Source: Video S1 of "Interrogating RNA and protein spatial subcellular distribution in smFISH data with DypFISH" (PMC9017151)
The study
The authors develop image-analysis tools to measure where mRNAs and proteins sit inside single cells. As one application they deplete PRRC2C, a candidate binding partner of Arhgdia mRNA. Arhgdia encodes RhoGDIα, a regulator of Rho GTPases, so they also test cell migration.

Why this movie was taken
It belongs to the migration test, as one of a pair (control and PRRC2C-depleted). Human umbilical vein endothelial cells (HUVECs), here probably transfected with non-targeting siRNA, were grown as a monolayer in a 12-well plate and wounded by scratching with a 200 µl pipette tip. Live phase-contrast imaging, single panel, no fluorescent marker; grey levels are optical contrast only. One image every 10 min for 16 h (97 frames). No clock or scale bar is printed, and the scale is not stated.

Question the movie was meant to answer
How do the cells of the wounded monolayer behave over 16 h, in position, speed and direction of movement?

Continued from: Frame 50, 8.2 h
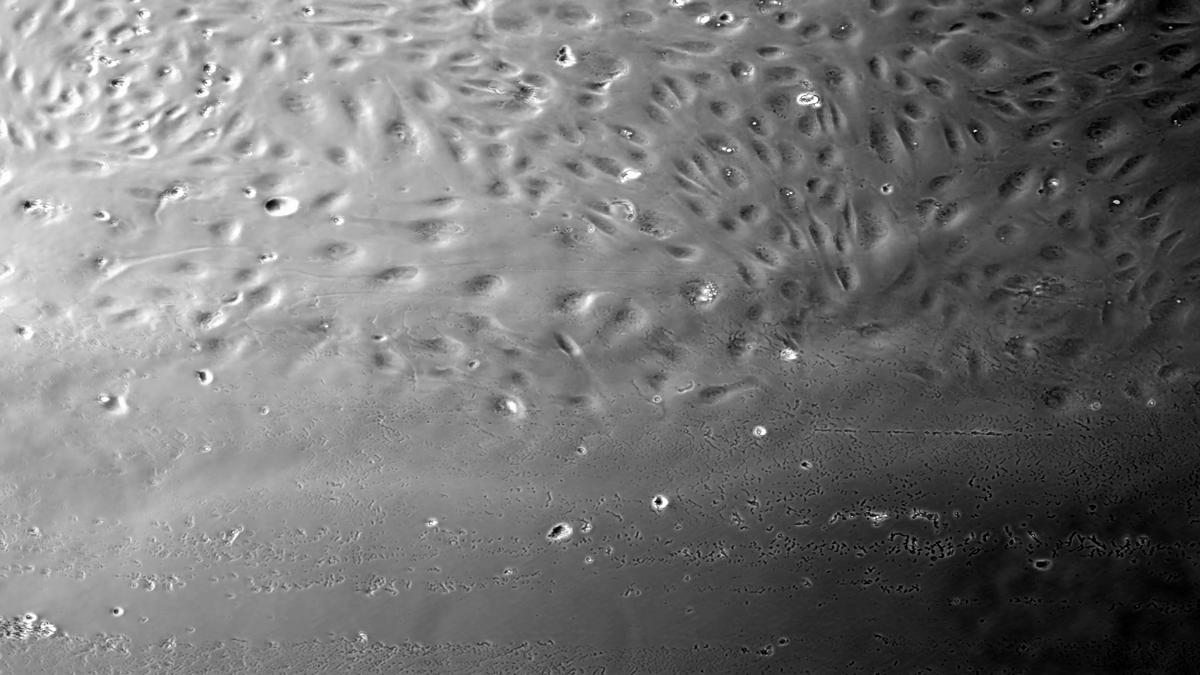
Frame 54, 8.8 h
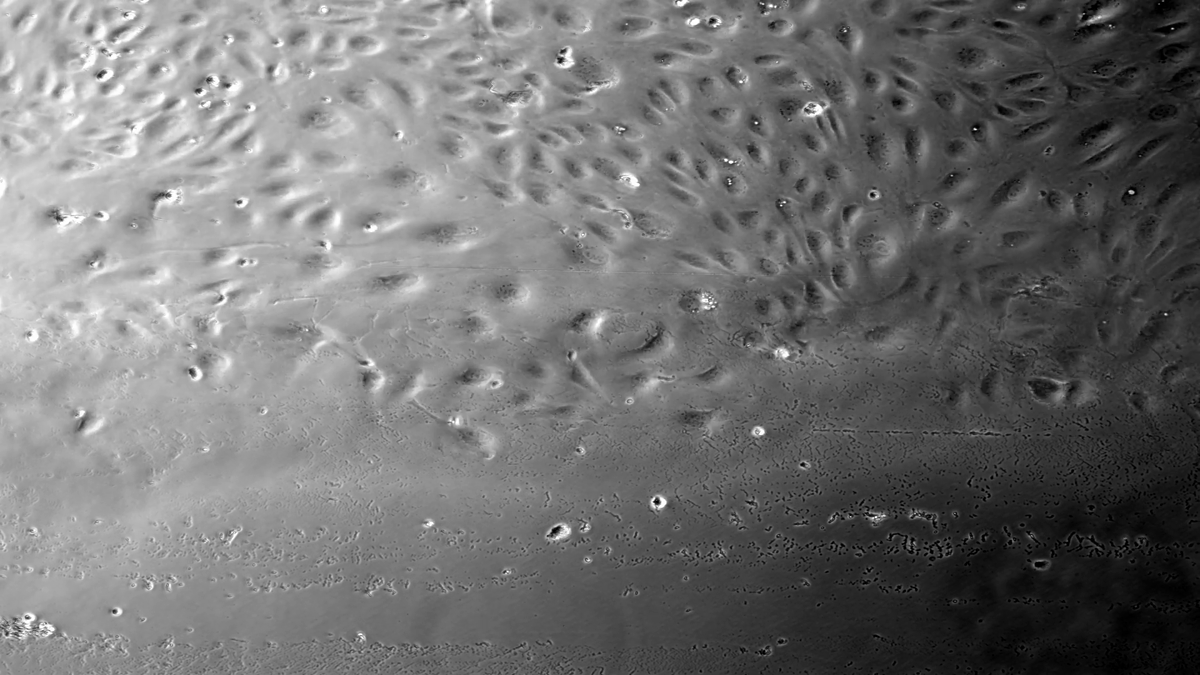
Mitosis and crawling now operate side by side along the margin. The rounded cell deep in the sparse stretch is already two bodies at 8.3 h, which flatten by 8.5 h, confirming division. At the dense margin, a flat edge cell contracts into a refractile, pointed body by 8.3 h, holds its place, and appears as two bodies by 8.8 h, probably a division that kept some substrate attachment. It is thus a pause in that cell's advance.

The edge cell carrying the refractile body makes the clearest forward move. It sends a tapered process into the gap at 8.5 h, and its body follows until by 8.8 h it has a broad front and a thin strand back to the sheet. The refractile body ends up at its rear, so protrusion is outpacing rear release.

Behind it, one gliding cell's long tail is no longer visible at 8.8 h, probably released. The far-edge refractile mass re-elongates at 8.3 h, draws up again by 8.7 h, and at 8.8 h is stretched once more, still bright and slightly nearer the gap. No daughters appear, which favours repeated contraction over division.

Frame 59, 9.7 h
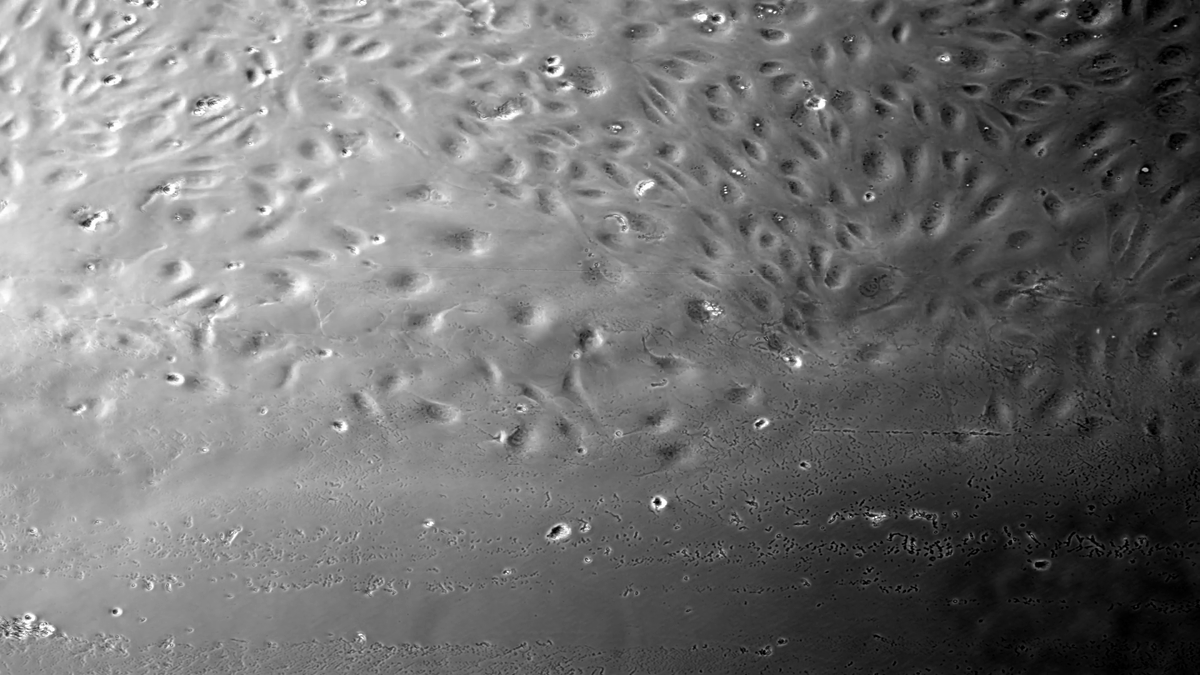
The sheet now gains ground where edge cells complete the crawling cycle and release their rears, though they still steer poorly. The edge cell carrying the refractile body loses its strand to the sheet by 9.0 h, then glides along the wound toward the dense stretch instead of going deeper; freed from its tether, it has probably shifted its protrusive, Rac-active side. Nearer the dense stretch, another edge cell draws into a refractile body at 9.0 h, becomes a thin crescent by 9.3 h, and has reflattened farther into the gap by 9.5 h. A cell behind it follows the same course. I see no clear daughters, so contraction followed by respreading fits better than mitosis. At the dense margin, the foremost cells reach the linear scrape mark by 9.7 h. Meanwhile the rows behind the rest of the sparse margin drift away from the dense stretch at least as fast as they move gapward.

Deeper in the sparse stretch, a cell contracts at 9.0 h, is strongly refractile at 9.2 h and appears as a pair at 9.3 h that soon flattens, probably dividing. The dense-margin pair flattened by 9.0 h, supporting cytokinesis. A bright body appearing in the gap at 9.5 h probably drifted in.

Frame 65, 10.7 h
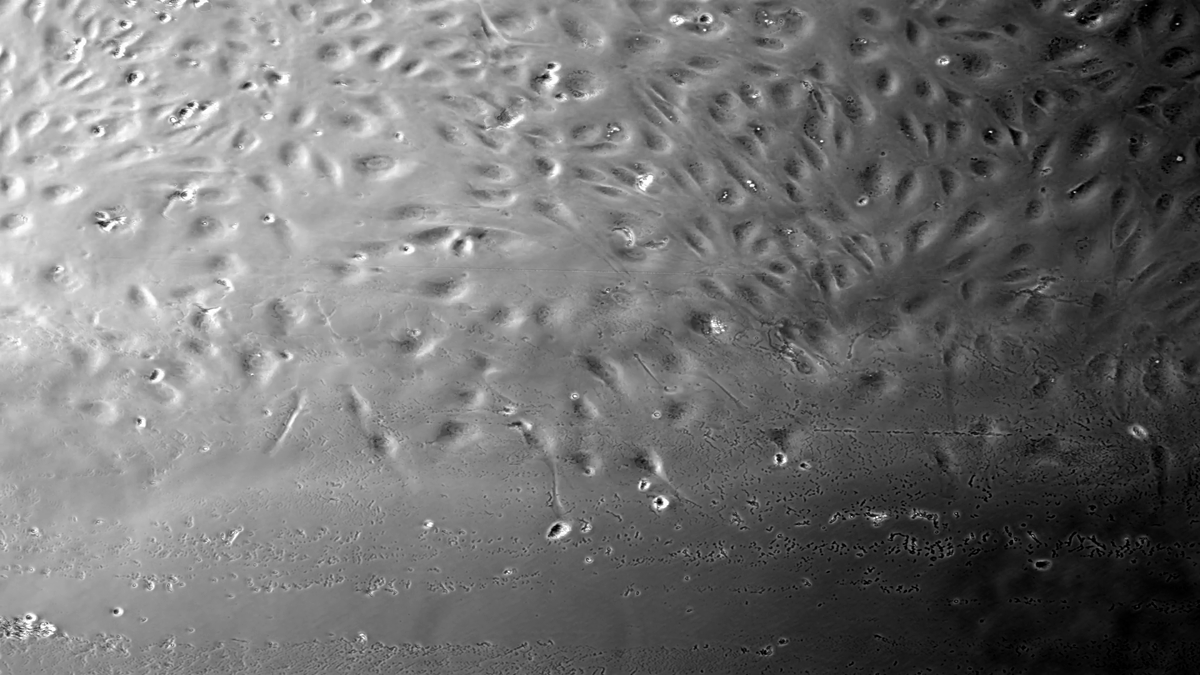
The edge cells are now turning their long axes into the wound, so crawling contributes more directly to closure. In the sparse stretch, one cell narrows at 9.8 h, stretches gapward on a long tail by 10.2 h, then shortens that tail by 10.3 h, a visible cycle of protrusion and rear release. A neighbour advances alongside. Closer to the dense stretch, another edge cell extends a thin process that reaches a rounded body lying in the gap by 10.5 h, while its own body stays behind; it is probably exploring with an actin-rich protrusion, though contact may be chance.

Just behind the margin, a flat cell contracts at 9.8 h, rounds at 10.0 h and is two bodies at 10.2 h, flattened by 10.3 h: a division. Deeper, an elongated cell becomes a refractile spindle from 10.2 to 10.5 h, never fully rounding, and shows clustered bodies between flat processes by 10.7 h. That is probably mitosis with adhesions retained, but contraction and respreading are not excluded.

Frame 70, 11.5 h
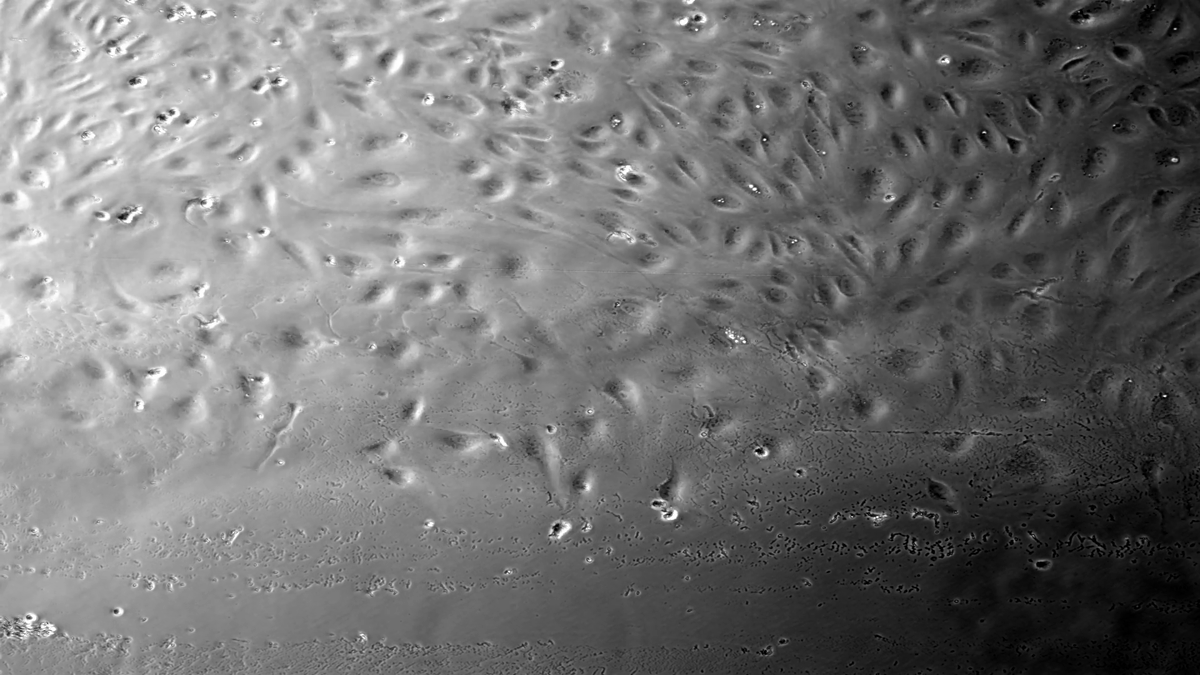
The wound edge gains ground through individual crawling cycles, while mitosis continues behind it. In the sparse stretch, the leading cell keeps a faint, tapering lamella pointed into the gap and moves gapward by more than half a cell length, with a second cell following close behind it. Steady protrusion with prompt rear release would give this movement. Next to it, the process touching a rounded body broadens by 11.5 h, but its own cell body stays almost where it was, so the protrusion has not yet built enough traction to pull the cell. Another edge cell closes on two rounded bodies, which shift slightly, as if pushed or pulled. At the dense margin, one cell also moves into the gap. By contrast, a thin spindle at the sparse edge bends and flexes without advancing.

Deeper, a flat cell contracts to a teardrop by 10.8 h, rounds by 11.0 h, is two bodies at 11.2 h and flattens by 11.3 h: a division. The clustered bodies of 10.7 h flatten into neighbouring cells by 11.0 h, favouring mitosis over simple contraction.

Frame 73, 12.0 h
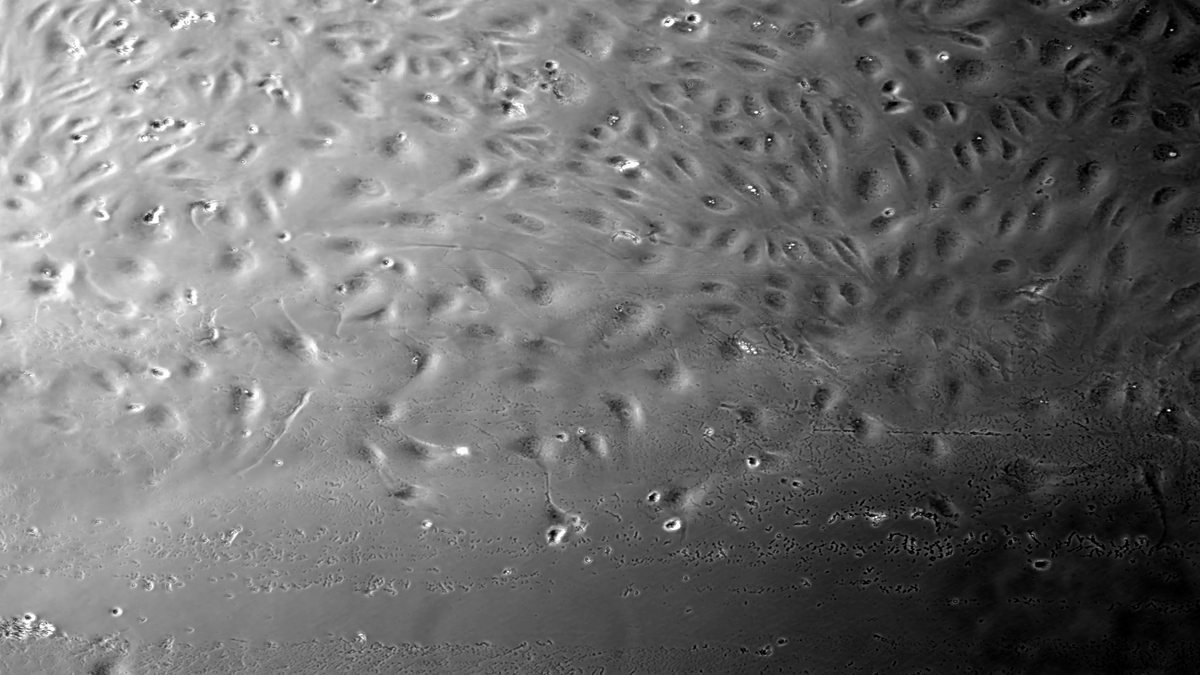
The edge cells stay strongly motile, but protrusion and body movement are poorly matched. The broad process reaching the rounded bodies narrows from 11.7 h to a thin strand by 12.0 h while its own cell body stays behind, so its adhesions at the tip did not draw the cell forward. A separate neighbour crawls up to the rounded bodies at the strand's tip. The edge cell that met two other rounded bodies draws out a long curved tail by 11.8 h and turns along the wound as the bodies separate, probably pushed apart.

Behind the margin, a granular cell glides toward the dense stretch and slightly gapward, its tail lengthening through 12.0 h, so rear adhesions still release late.

In the dense stretch, a cell contracts by 11.8 h and is two bodies at 12.0 h, fitting division. In the sparse stretch, another rounds by 11.8 h and becomes two bodies that lie flat side by side at 12.0 h, also a division. A dark body appears across the gap, possibly from the opposite margin.

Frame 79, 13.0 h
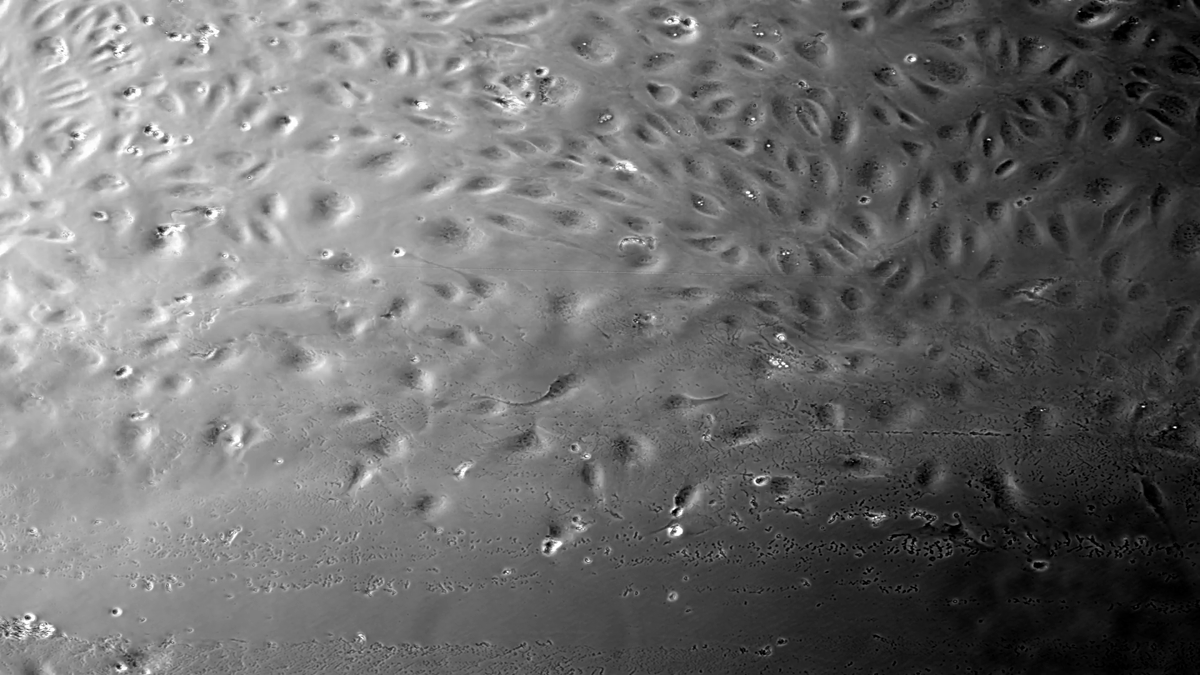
The edge cells are now resolving stretched shapes by letting go at the rear, so polarity turns over quickly while net advance stays modest. The strand touching the rounded bodies is gone by 12.2 h while its own cell stays back, so that process failed as a traction arm. Beside it, an edge cell draws out a long curved tail along the wound from 12.3 to 12.8 h, then is compact among the rounded bodies at 13.0 h, probably after adhesion release and Rho-driven contraction. The gliding granular cell's tail seems to break: its far part is a strand ending in a bulb at 12.2 h and is gone by 12.3 h, while a short remnant stays on the cell. That fits a tail torn under tension and recoiling.

In the sparse stretch, a crescent-shaped cell contracts by 12.5 h, probes gapward and reflattens. The flexing spindle thickens toward a granular neighbour and is no longer distinct at 13.0 h; it may have respread or slid beneath it. Two cells just behind the margin trail tails in opposite directions, so guidance remains local. At the dense margin, several cells reach toward the scrape debris.

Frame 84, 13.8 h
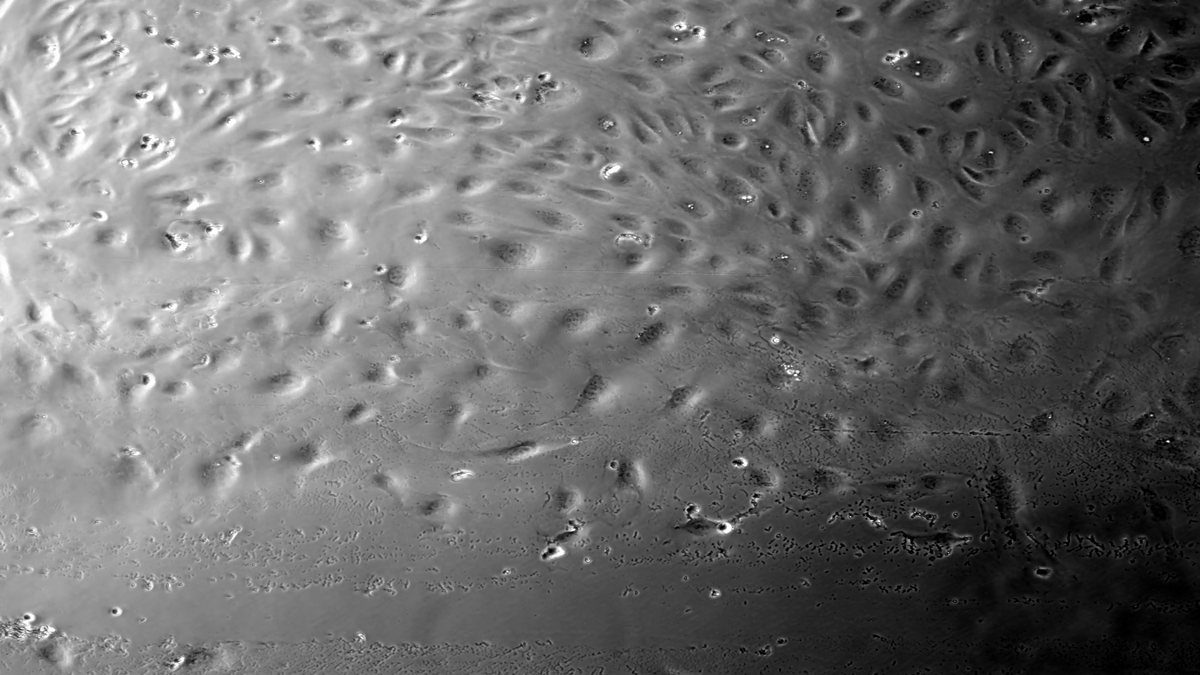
The edge cells keep advancing by short, independent strides, and division briefly interrupts one of them. At the dense margin, a flat cell is round by 13.2 h, two bodies by 13.3 h and two flattening cells by 13.5 h: a quick division whose daughters soon respread beside the gap. Next to them, a cell elongates across the wound axis, its thin front reaching past the scrape debris by 13.8 h, one of the better gapward orientations so far.

The compact cell among the rounded bodies spreads from 13.5 h and lies flat and slightly deeper in the gap by 13.8 h, still touching one body, so its contraction came before renewed spreading.

In the sparse stretch, the cell with the long curved tail loses it between 13.3 and 13.5 h, probably by adhesion release. A neighbour instead stretches into a long spindle along the wound toward the dense stretch, so bare space alone still does not set direction. Dark bodies across the gap may belong to the opposite margin.

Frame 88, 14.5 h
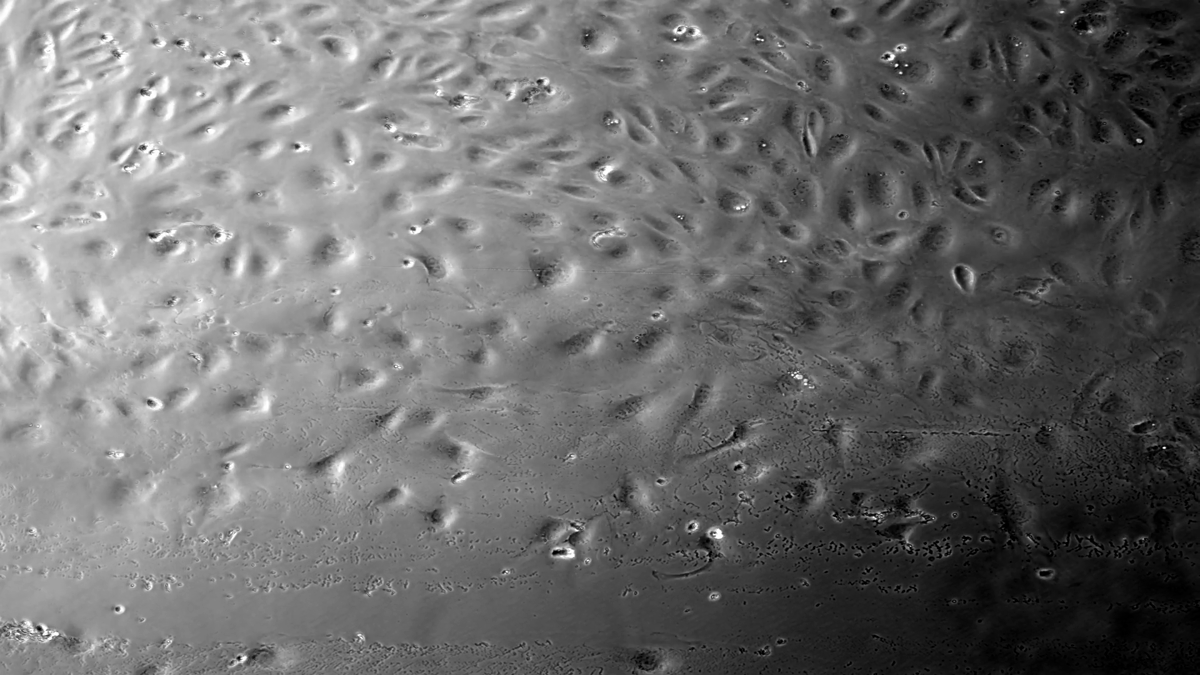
The edge cells still migrate mainly by losing one end of a stretched body, and this can reverse their direction. In the sparse stretch, the long spindle lets go of its end facing the dense stretch by 14.2 h, recoils and shifts the opposite way along the wound. The orientation I read at 13.8 h therefore did not predict its travel; probably the better-anchored end won the tug-of-war. Its neighbour drags a curved tail, loses it by 14.3 h and moves toward the dense stretch. Farther back, a thin strand joining two cells at 14.2 h parts by 14.3 h and shortens, either a stretched junctional tether or a retraction fibre.

The edge cell beside the rounded bodies narrows to a thin curved process, so its respreading was brief. In the dense stretch a cell turns refractile by 14.5 h, perhaps entering mitosis. Across the gap, a granular cell creeps stepwise into view, supporting an advancing opposite margin.

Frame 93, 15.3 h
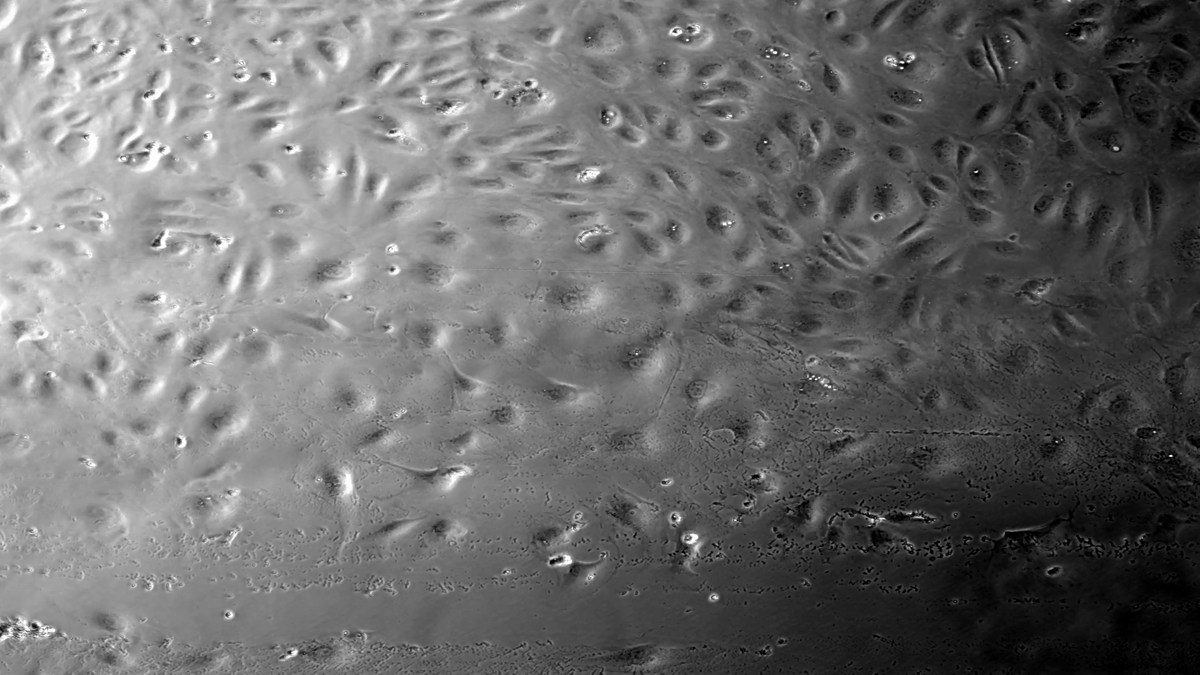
The best-oriented edge cell completes a stride, then turns. At the dense margin, the cell stretched across the wound axis thins to a strand by 14.8 h, lets go of its rear and is compact near the gap at 15.0 h, then re-extends along the scrape debris by 15.3 h. Its good orientation of 13.8 h therefore produced real displacement but no lasting direction; debris or patchy matrix may be guiding it. In the sparse stretch, one edge cell sends a thin process gapward while its body lags, and another stretches along the wound and turns refractile with little net travel. The thin, curved cell beside the rounded bodies pulls its process in by 15.0 h.

In the dense stretch, the refractile cell of 14.5 h is two bodies by 14.7 h, confirming mitosis. A neighbour follows, paired at 14.8 h, and its daughters flatten and elongate by 15.0 h. Across the gap, more flat cells come into view, strengthening the case for an advancing opposite margin.

